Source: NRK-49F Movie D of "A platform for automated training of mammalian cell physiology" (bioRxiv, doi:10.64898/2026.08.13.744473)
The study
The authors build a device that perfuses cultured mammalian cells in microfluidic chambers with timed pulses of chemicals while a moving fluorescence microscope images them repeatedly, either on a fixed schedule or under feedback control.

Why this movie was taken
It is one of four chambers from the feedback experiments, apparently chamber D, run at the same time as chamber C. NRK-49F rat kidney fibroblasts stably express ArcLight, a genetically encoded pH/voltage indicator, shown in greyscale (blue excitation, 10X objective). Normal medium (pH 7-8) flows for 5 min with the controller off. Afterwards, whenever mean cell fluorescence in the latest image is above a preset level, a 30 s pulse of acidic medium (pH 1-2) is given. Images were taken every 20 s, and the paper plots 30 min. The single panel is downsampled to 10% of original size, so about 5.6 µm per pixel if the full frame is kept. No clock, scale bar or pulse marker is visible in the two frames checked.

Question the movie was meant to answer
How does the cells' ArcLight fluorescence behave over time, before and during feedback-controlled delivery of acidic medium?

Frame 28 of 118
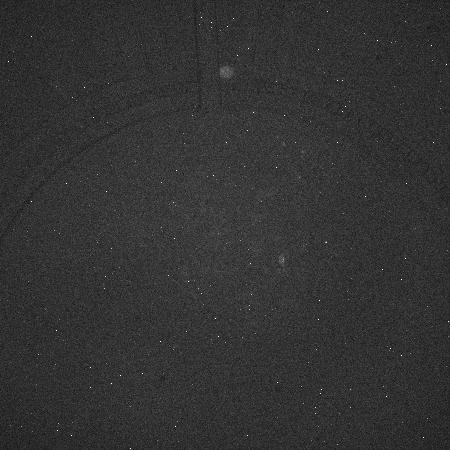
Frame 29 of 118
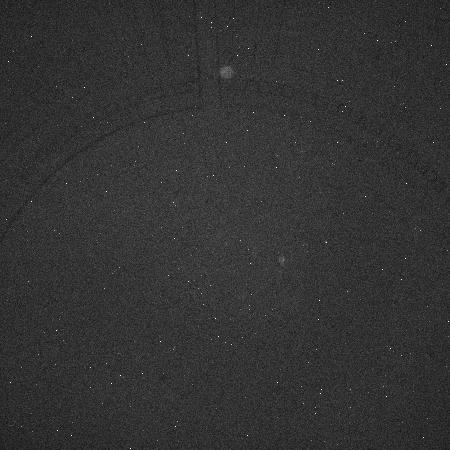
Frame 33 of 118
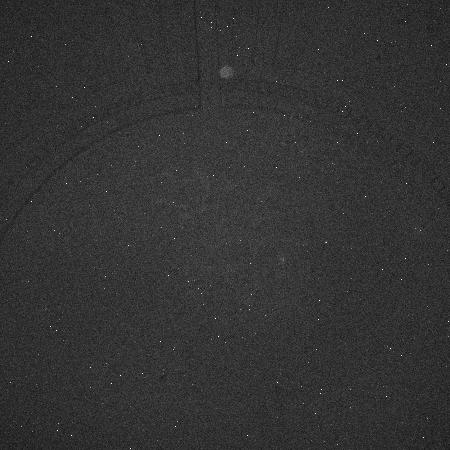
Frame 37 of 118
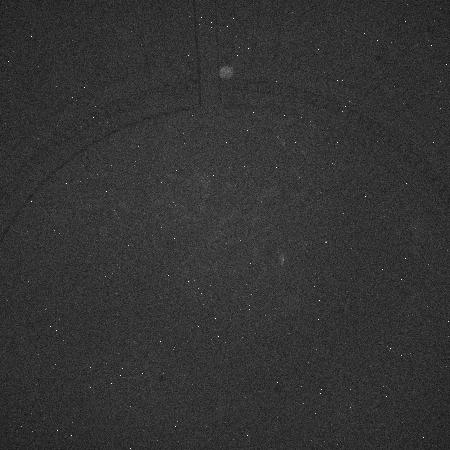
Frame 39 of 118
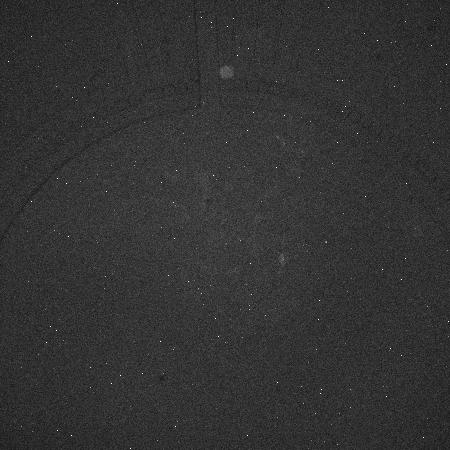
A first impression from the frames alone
The paired bodies are among the first to dim but return after the strand, breaking the rule that first quenched is first recovered. Seen in frames: the paired bodies fade at about frame 27, an image before the strand collapses, and in the same image as the strand in the second fall (53). Yet they are still almost absent at 33-34, only faint at 37-39 and clear by 41-44. After the second fall they are absent at 57-59, faint at 61 and clearer by 64, while the strand is returning by 59-61. This corrects the summary's claim that recovery followed the order of dimming. Inference: washout from the opening side alone does not predict it. Compact or rounded cells may clear protons more slowly (less surface per volume, less exporter, leakier membrane), or these bodies may sit in a poorly flushed corner where acid lingers. The lower compact body also recovers late, but its late dimming confounds that comparison. The late return happens in both responses, though these bodies are only a few pixels across.

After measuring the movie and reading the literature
One of two adjacent spots recovers slowly
After each of two acid pulses one small bright body took nearly twice as long as the flat cells to regain half its fluorescence, while its neighbour about 50 micrometres away was late only the first time; the paper's figure already draws such a slow trace, and whether the cause lies in the cell or in the local flow was not tested.

What decides the cause could not be run: no washout dye, no exchanger inhibitor, no full-resolution shape. What follows is a timing result on one pair of bodies, with a cause inferred.

Dimming. The pair is not measurably first. It falls 0.4 frame before the strand [-1.2 to 0.5 early/late], at one image per 20 s, and leads only the lower body. The reader's frame-27 impression is one noisy image.

Recovery. The two bodies are not one thing. The lower-right body is late in 2 of 2 pulses: half-recovery at frame 38.0 against 33.7 for flat cells, then 63.5 against 58.9. The upper-left is late in pulse 1 (0.43 recovered at frames 33-38, strand 0.77) and normal in pulse 2 (0.71 v 0.81). Of 401 same-sized bodies injected with the flat-cell time course, none looked as slow as the lower-right body in either pulse, so the detection limit does not explain it.

Rule. Order of dimming does not predict order of recovery in chamber D (rho 0.06 and -0.11, 29 peaks). There is no rule to break.

Counts. Peaks slow in both pulses: 2 of 29 here, and 1 of 18, 1 of 55 and 3 of 33 in chambers A, B and C. All are bright, where the test is most sensitive.

Cause. For a cell property: bodies 48 µm apart separate in pulse 2, a nearby flat cell is normal, and the equally slow lower body is far away. For location: the bodies are not resolved from each other in pulse 1, and near neighbours recover alike in B and C, nearly in D. Compact shape is not a general rule (not significant in 4 of 4 chambers). Brightness tracks slow recovery in B and D but not in A or C. I put a cell property at about 55% and local washout or position at about 25%.

Source and literature. Figure 10 already draws a trace in chamber D that is early, deep and very slow, fitting the lower-right body in time (identity inferred); the passages read do not discuss it. Cell-to-cell differences in recovery after acid are known (PMC11843512). What is left is an ordinary slow individual, drawn but not discussed. The authors' per-cell traces against position and shape, with a flow dye, would settle it.

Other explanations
1. Local washout or position (about 25%). For: the Moran results above; UL, LR and the third body are all late in pulse 1; recovery depends on y in B (rho -0.40, -0.49) and in C pulse 2 (-0.47). Against: UL and LR separate in pulse 2; the nearby flat cell is normal; the equally slow lower body is over 100 px away; y has no effect in D (0.09, 0.03). Not excluded without a dye.

2. Compact shape as a general rule (about 10%). For: the three compact bright bodies in D average 0.36/0.42 v 0.80/0.71 for 7 others; C leans that way, 0.68/0.45 (n=6) v 0.79/0.70 (n=3). Against: B compact bright 0.42/0.32 (n=5) v 0.41/0.35; compactness rho not significant in 4 of 4 chambers (D -0.30 and -0.34, p=0.11 and 0.07; B +0.14, +0.13). UL is as compact as LR (4.0 v 4.3).

3. Brightness (reporter amount, thickness; may be one of the cell properties above). For: B (-0.37, -0.65) and D (-0.42, -0.48), all p<0.03. Against: A and C not significant in either pulse.

4. Noise or detection limit: rejected for LR, 0 of 401; UL in pulse 2 shows no effect to explain.

5. Drift or jitter (under 3%): bead jitter sd 0.27/0.20 px. The bead outside the chamber fades slowly, 31 to about 27 grey levels over the movie so far, without a matching dip and recovery.

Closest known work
Nearest: PMC11843512 (opened), single HeLa cells given local acid. Same: recovery differs between cells, is longer or incomplete after heavier exposure, and is slower inside the cell than outside. Differs: dose set by distance there; dye, cell type and delivery. Left as new: only that near neighbours under one perfused pulse can differ, seen clearly in one pair and one pulse here.

PMC9064095 (opened): two endothelial cell types differ in recovery and exchanger isoforms; population data.
PMC1968730 (opened): exchanger activity in tumour-cell subpopulations by flow cytometry.
PMC4242678 (opened): the pHluorin in ArcLight has pKa about 7.1, so acid dims it.
PMC10281514 (abstract only): single-cell intracellular pH varies through the cell cycle.

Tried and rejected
'First dimmed, first recovered' as a rule: tested on the hot-pixel-masked set, late fall v recovery is null wherever it can be measured: A 0.27 (p=0.28), B -0.02, C 0.01/-0.16, D 0.06/-0.11 (pulse 2 of A and B had no frame between windows). Against this, an earlier table gave positive correlations in pulse 2 (A 0.45, B 0.26, C 0.34, all p<0.03), but it was contaminated by fixed hot pixels such as (420,230); the small strict set had B pulse 1 rho 0.61, p=0.04, n=12. Both concern three other chambers, not D.

Dimming does run from the top down: y v fall positive in pulse 1 in A, C and D (0.50, 0.56, 0.50).

Sigmoid-product fits were degenerate and were dropped for monotone crossings and window fractions; their pulse-2 pair estimate (53.8) is not usable and went against the late return. Repeated or spliced frames: none, frame differences are uniform.

